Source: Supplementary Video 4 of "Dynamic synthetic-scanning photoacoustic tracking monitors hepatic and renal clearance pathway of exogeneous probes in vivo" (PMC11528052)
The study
The authors develop a photoacoustic tomography method (laser pulses in, ultrasound out) to follow injected dyes and drugs through the organs of living, anaesthetised mice, and test it in healthy animals and in animals with liver or kidney injury.

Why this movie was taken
It is part of the first description of the method, using the small-molecule dye A1094 injected through the tail vein of a nude mouse with no induced injury. A single cross-section of the trunk at kidney level is imaged at 1064 nm with a full-ring detector. Grey is the endogenous signal (mainly blood, showing vessels and organs). Colour, blue (low) to red (high), is labelled "Drug concentration": the change from the averaged pre-injection image, with low values cut off. The paper says this section contains the abdominal aorta, inferior vena cava, both kidneys, intestines, spleen, caecum and spinal cord. Arrows and names appear in some frames. The clock runs from 00:00 to 48:27 s (probably about 48 s); the injection time on it is not stated. Scale bar 2 mm.

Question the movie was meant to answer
Where in this section does dye signal appear after injection, when, and how does it change over time?

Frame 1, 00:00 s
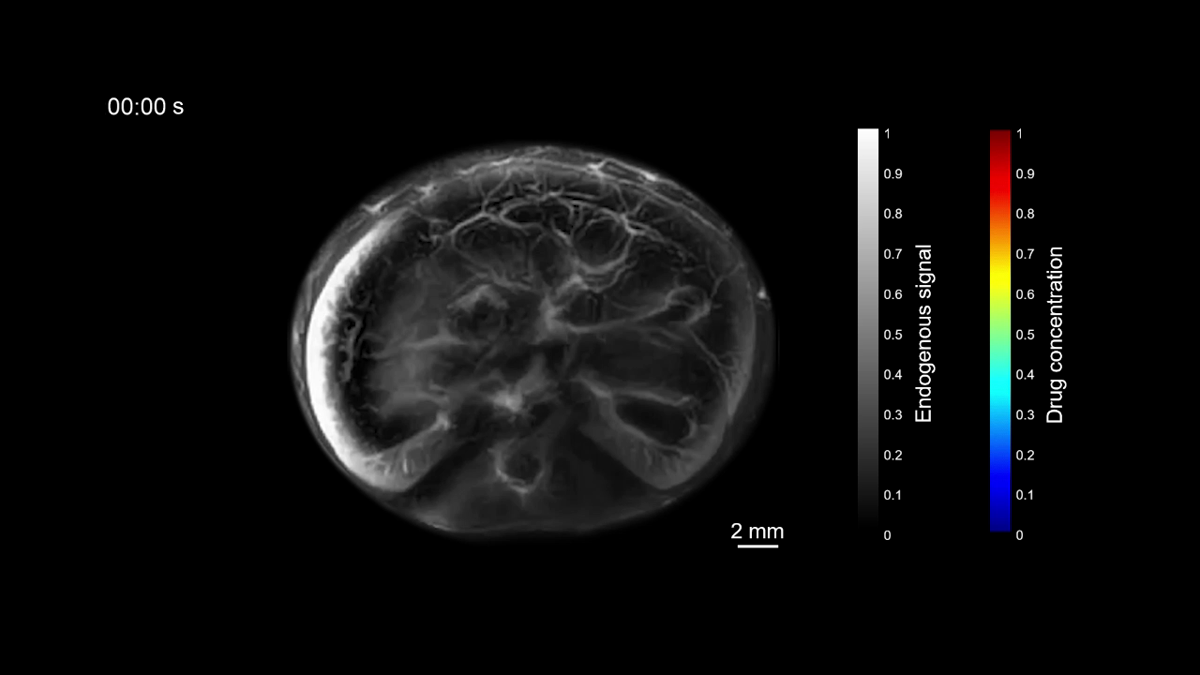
This is a slice through the trunk of a living mouse at kidney level, where blood delivers and collects whatever has been injected. Dye from the tail vein normally drains into the inferior vena cava, passes through the right heart and lungs, and returns down the abdominal aorta, so this section can catch both the venous inflow and the arterial first pass. A mouse completes that circuit within seconds. The kidneys receive a large share of cardiac output and can filter small, unbound solutes at the glomeruli; gut and spleen are also well perfused, and protein binding would slow filtration. The experiment asks in what order A1094 reaches these compartments, and whether it lingers.

At present no dye is detectable: the section shows only endogenous contrast, mainly haemoglobin. The ring around the spinal canal marks the dorsal side, and the brighter tissue just ventral to it is probably where the aorta and vena cava run. Branching vessels outline gut loops ventrally and converge on what may be the mesenteric root. The intense crescent along one flank is probably blood-rich spleen, though uneven illumination could exaggerate it. The kidneys cannot be assigned confidently yet; dye arrival should help. Absence of signal means only that any dye is below the cutoff.

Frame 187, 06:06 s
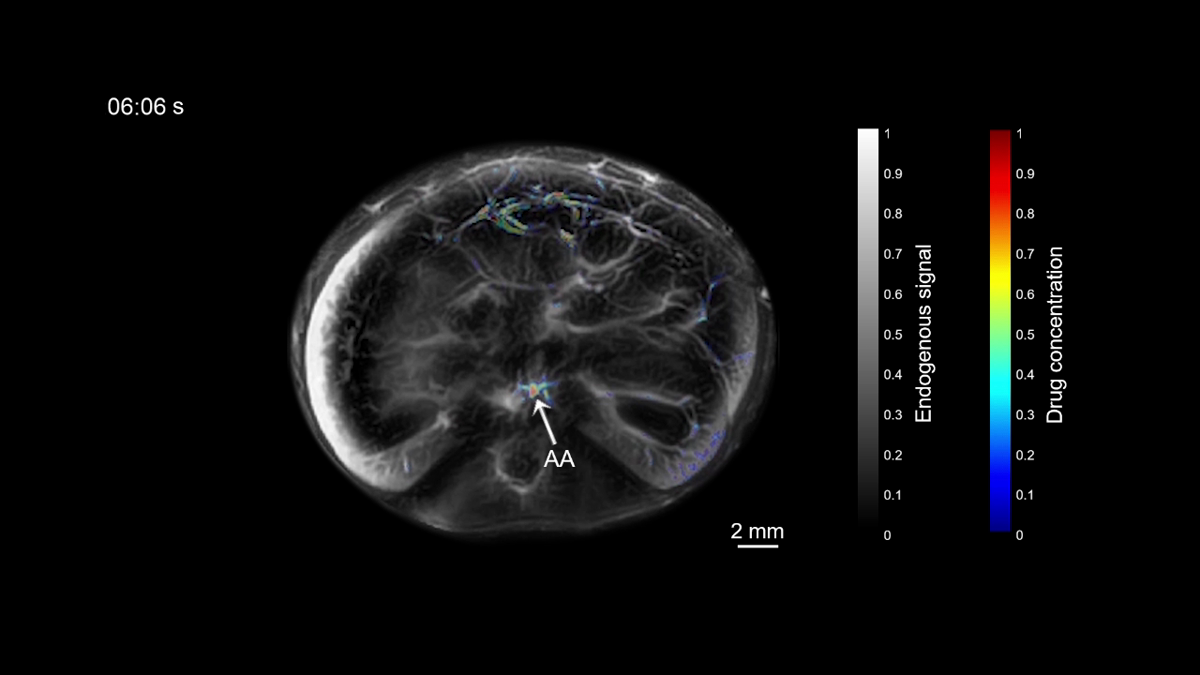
A1094 is now entering a large midline vessel ventral to the spine, labelled abdominal aorta (AA): the vessel starts to brighten at about 5.2 s, crosses the cutoff at 5.4 s and is fully marked by 5.6 s. If the label is right, this is dye that has passed through the heart and lungs and is returning in arterial blood, and venous inflow went unseen, perhaps because it was brief, dilute or below the cutoff. Undiluted dye arriving up the vena cava would look the same, and only knowing which side of the animal is which would help to separate them.

Fine vessels on one flank and speckles in the striated tissue dorsal to them, perhaps renal cortex, show weak signal, so arterial branches may be starting to fill. Vessels around the ventral gut loops light up more strongly. Mesenteric arteries could deliver dye that fast, but these loops have also shifted since the start, so some of the signal may be motion against the baseline.

The dye-free bright spot beside the labelled vessel is its partner, the vena cava if the label holds. It would then lie on the animal's right, making my spleen assignment for the crescent on that side doubtful.

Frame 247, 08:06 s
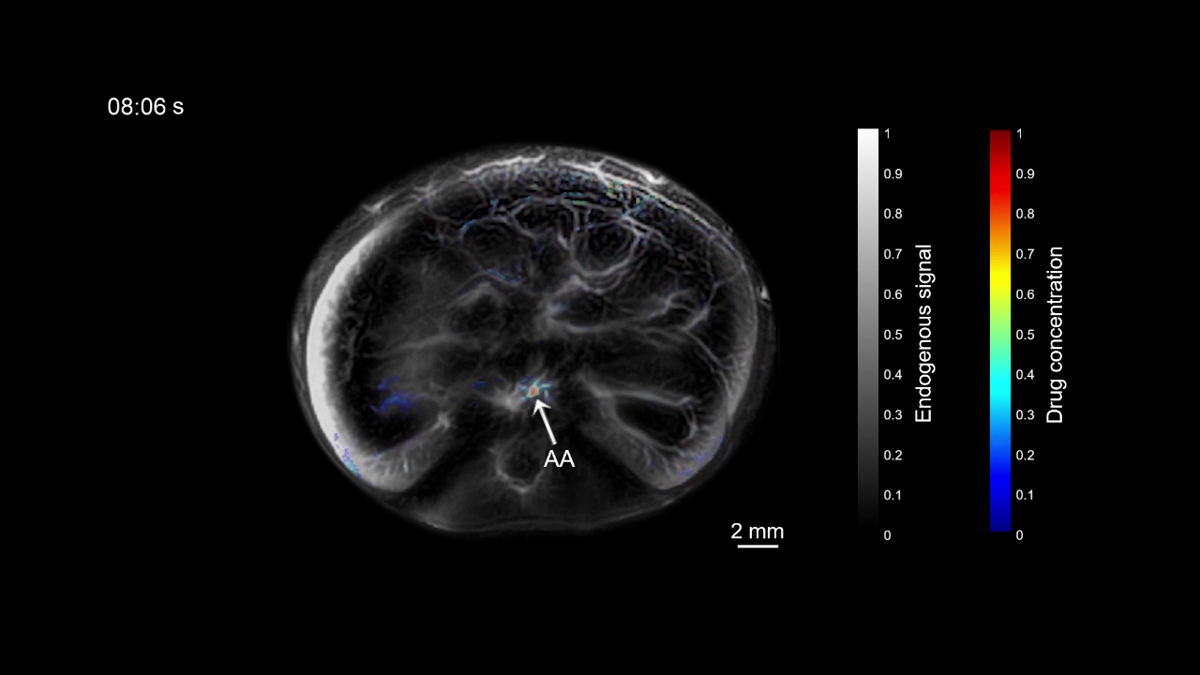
The abdominal aorta continues to carry A1094 through these two seconds, so arterial delivery is sustained. Its signal stays strong to about 7.5 s, then shrinks, keeping a bright core at 8 s. That could be the first edge of the bolus passing, but the drop coincides with a sudden shift of the gut loops and ventral wall, probably a breath, which may have moved the vessel relative to its baseline position.

The gut now looks less convincing as an early dye target: its signal fades while the aorta is still strong, then flares and redistributes as the loops move. Much of what I tentatively read there as mesenteric filling is therefore probably motion. The flank speckles also wax and wane, so they do not yet establish renal filling.

A faint patch deep to the flank crescent is new at 8 s. It could be early tissue perfusion, but it follows the movement and needs to persist. The presumed vena cava still shows no clear dye, so venous return is not yet detectable.

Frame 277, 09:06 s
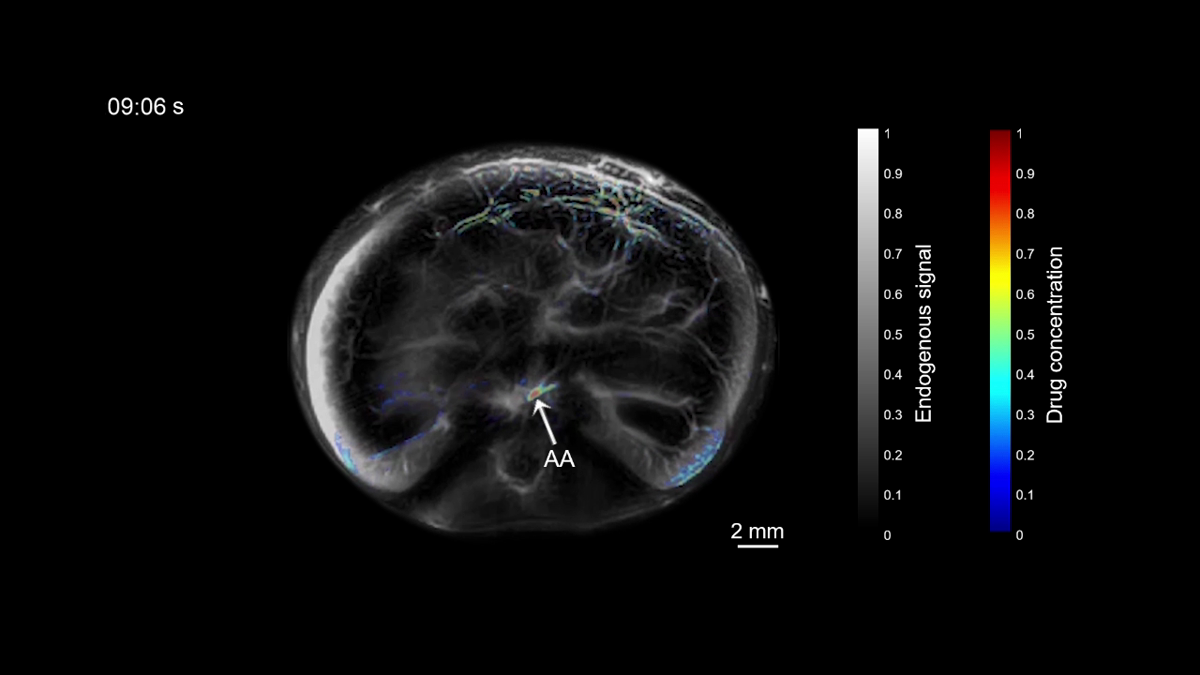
A1094 is probably now filling the outer cortex of both kidneys. The speckled signal at the dorsolateral edge of the striated tissue builds on both flanks from about 8.2 to 9 s. The radial striations would suit cortical vessels, and paired filling a few seconds after the labelled aorta suits arterial delivery. This strengthens the flank signal I called inconclusive. The last step is less trustworthy: within about 0.1 s the cluster opposite the crescent triples while the rim beside the crescent thins, which fits movement better than blood flow. So soon after arrival, the dye is probably mostly in cortical blood; filtration cannot be judged yet.

The labelled aorta keeps a bright core, so delivery continues, but at roughly half its strength before 7.5 s. The first concentrated edge may have passed, or the vessel may have moved. Its late elongation comes with the movement.

The patch deep to the crescent persists, then thins as the body shifts, while signal over the ventral gut loops flares as they change shape, so motion remains a likely cause of both. The bright vessel beside the labelled aorta still shows no clear dye.

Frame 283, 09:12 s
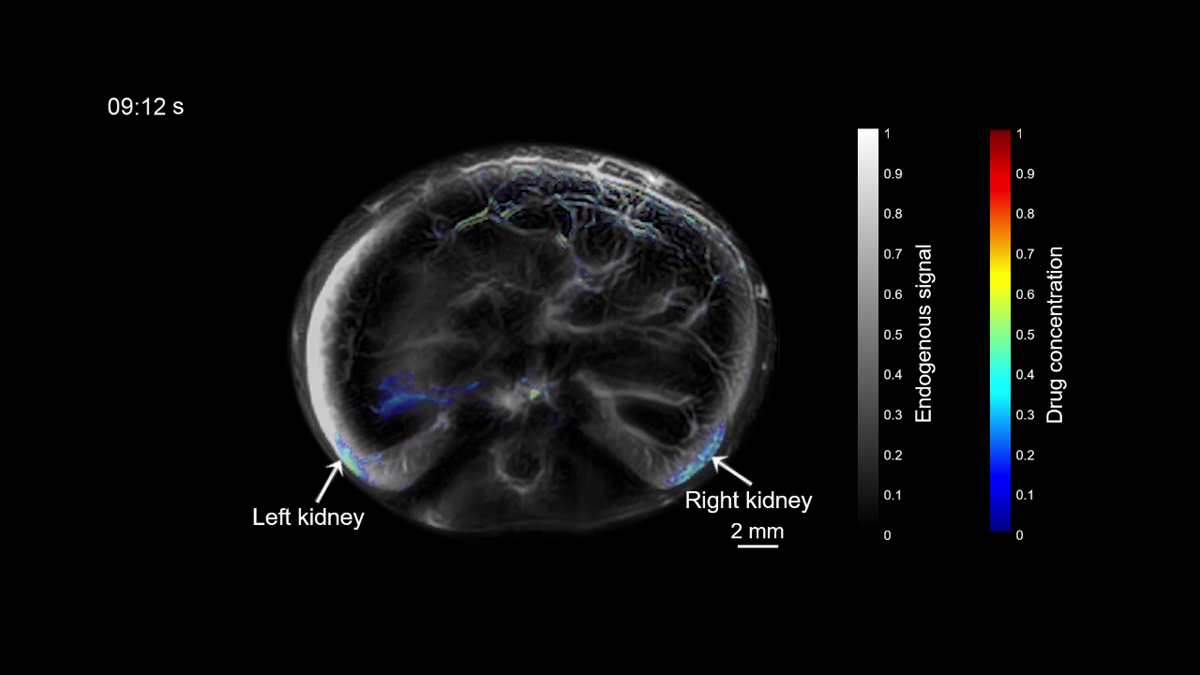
Both kidneys keep dye in their outer cortex through this fraction of a second, and the new labels confirm that these are the organs marked. The left rim becomes denser and stronger, while the right keeps a similar level and reaches further ventrally along its edge. The left rim roughly doubles as the gut loops move again, so its exact extent partly reflects motion. The dye stays superficial, so nothing yet shows passage into medulla or urine.

The patch deep to the crescent spreads into a weak, branching area with a streak toward the midline. Vessels or perfused gut could explain it, but it grows with the movement. The signal in the labelled aorta shrinks and weakens, which could be vessel displacement rather than falling dye.

The labels put the crescent on the animal's left, so my spleen assignment is plausible again. They also put the dye-filled vessel just right of the midline and the dye-free bright vessel about 1.5 mm away on the left. The vena cava is typically the right-sided of the two (PMC6983968, in people; mice normally match). The vessel labelled aorta may therefore be the vena cava carrying dye straight from the tail, and the roughly 3 s between its filling and the renal rims would suit passage through heart and lungs. The label may still be correct.

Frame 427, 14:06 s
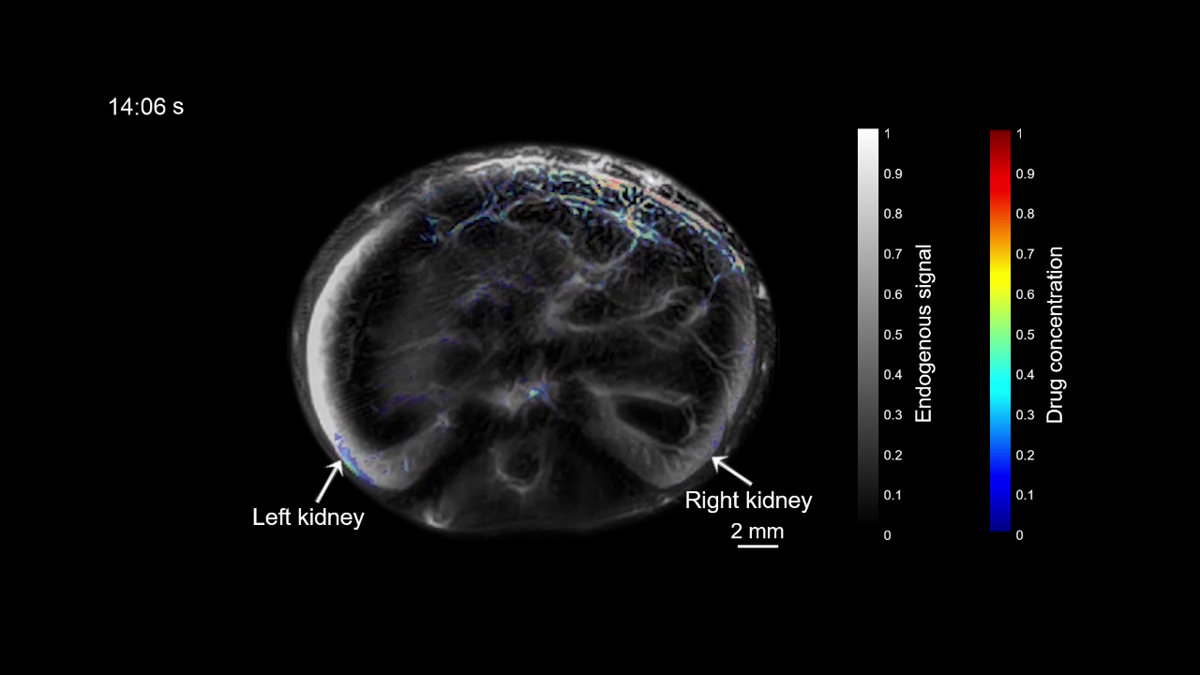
Much of the organ signal seen near 9 s now proves to depend on breathing position. Between a movement at 9.4 s and the next at 11.0 s, the right renal cortex, the patch deep to the presumed spleen and weak patches in central gut vessels, new at 10 s, are all strong together. At 11.0 s they drop abruptly, and the right cortex is below the cutoff within half a second and stays so to about 14 s. Blood could not leave three organs at once that fast, and the labelled aorta is still bright, so tissue sliding through the section is the likely cause. My earlier case for right-kidney filling from persistence was therefore too strong.

The left renal cortex keeps a thinner, weaker rim through the same breath, so renal perfusion is better supported there. A few isolated specks deeper in its striations are too sparse to show movement into tubules or medulla.

The labelled aorta weakens gradually, dips near 13 s with a movement, then partly recovers. The concentrated phase of dye delivery may be waning, but it has not ended.

Signal along the ventral loops and wall rises to about 12.5 s and stays high. Gut perfusion could contribute, but loops resettled away from their baseline position would also give lasting signal.

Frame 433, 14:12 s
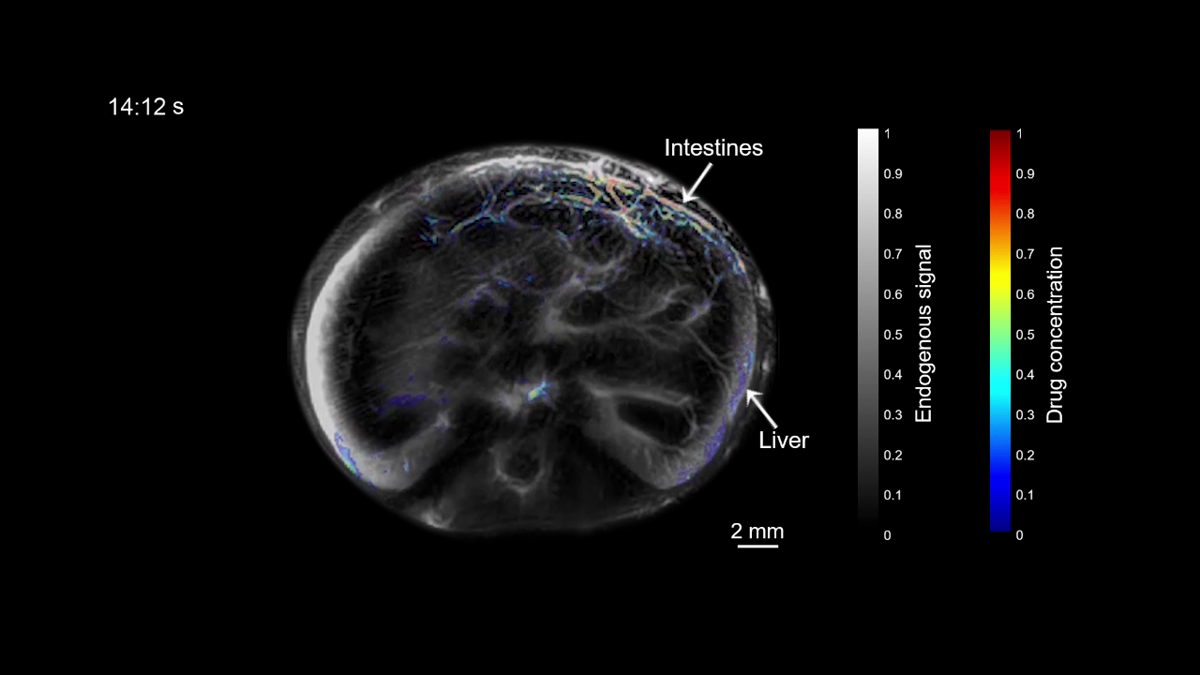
A1094 is now detectable in the tissue labelled liver, the thin strip along the right flank, where a few specks become a nearly continuous weak band. The liver receives blood from the hepatic artery and, in larger volume, from the portal vein after it has crossed the gut and spleen, so it normally fills later than the kidneys. The band is probably dye in sinusoidal blood; uptake by liver cells cannot be judged yet.

The right renal cortex regains its rim in the same fraction of a second, and the aorta brightens, while the left cortex barely changes. Such an abrupt joint return suggests tissue moving back into register, so part of the liver's apparent onset may be too. It also means the earlier aortic fall was weak evidence for the first pass ending, and the ventral extension I gave the right kidney at 9:12 may have been liver.

The ventral signal, now labelled intestines, stays strong, but gut motion still limits what it says about perfusion.

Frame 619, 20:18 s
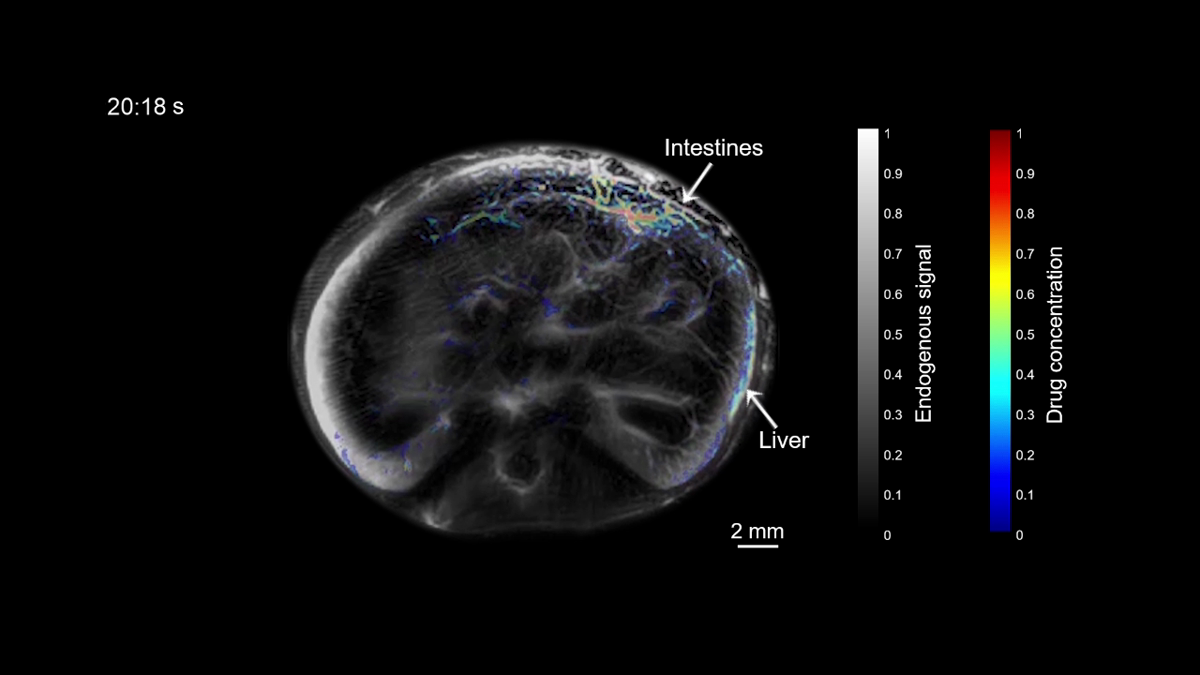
The right flank labelled liver now holds signal that probably reports A1094, while the vessel labelled aorta loses it. The strip strengthens over about 3 s, peaks near 17 s, then eases but stays well above its level at 14 s. The labelled aorta falls below the cutoff at about 18 s except for weak specks, so its concentrated inflow, some 12 s long, has ended, leaving diluted recirculating dye. That is long for a circuit of seconds, so it probably reflects a slow injection. A liver lag suits portal blood that crosses gut and spleen first, with dye pooling in sinusoids; uptake by liver cells remains possible but unproven.

The 17 s peak comes as the whole section, spine included, shifts by about 0.1 mm, so motion exaggerated it. Persistence afterwards makes simple realignment less likely, but the unmarked body wall just outside the strip brightens too, while the left flank wall has dimmed since the start. A slow change in lighting or position may therefore add to the liver signal.

The band over the right kidney also peaks near 17 s, then thins, while the left cortex stays weak. Healthy kidneys should not diverge so much, so overlying liver or displacement probably contributes. A few specks along the left kidney's inner margin are too sparse to show filtration.

Deeper gut vessels gain weak, fluctuating signal from about 16 s. Mesenteric perfusion is possible, but the loops keep moving.

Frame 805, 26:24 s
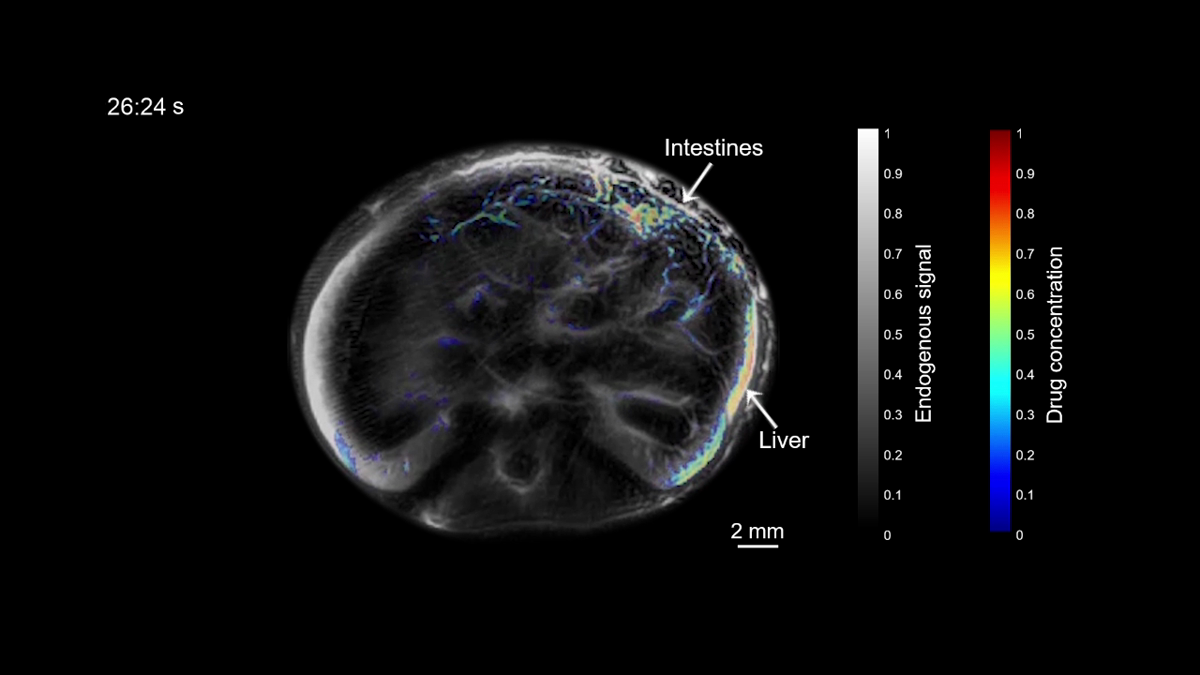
The liver strip still marks A1094 and ends stronger than at 20 s, with signal in the labelled aorta still below the cutoff. Its course is uneven, with a high near 21.5 s, a dip at 22.5 s, then an uneven climb to 26 s. Hepatocytes could not take up and release dye that fast. The swings also outlast single breaths, which come every 1.3 to 1.7 s here, so a slower slide of the lobe, perhaps pushed by gut, probably carries thicker or thinner liver through this section. Retention without signal in the great vessel suits sinusoidal pooling, possibly with early cell uptake, but a true rise is unproven because the unmarked right body wall brightens in parallel.

The band over the right kidney follows the liver only loosely: it nearly vanishes at 23.4 s, when the liver is already recovering, and returns strongly by 26 s. Overlying liver cannot be its only source, and displacement of kidney or perirenal tissue probably contributes.

The left renal cortex reaches its weakest near 23 s, then regains a small, weak patch on its outer edge.

Vessels around the right-sided gut loop keep weak signal throughout, which makes mesenteric perfusion more plausible, though its strength follows loop movement.

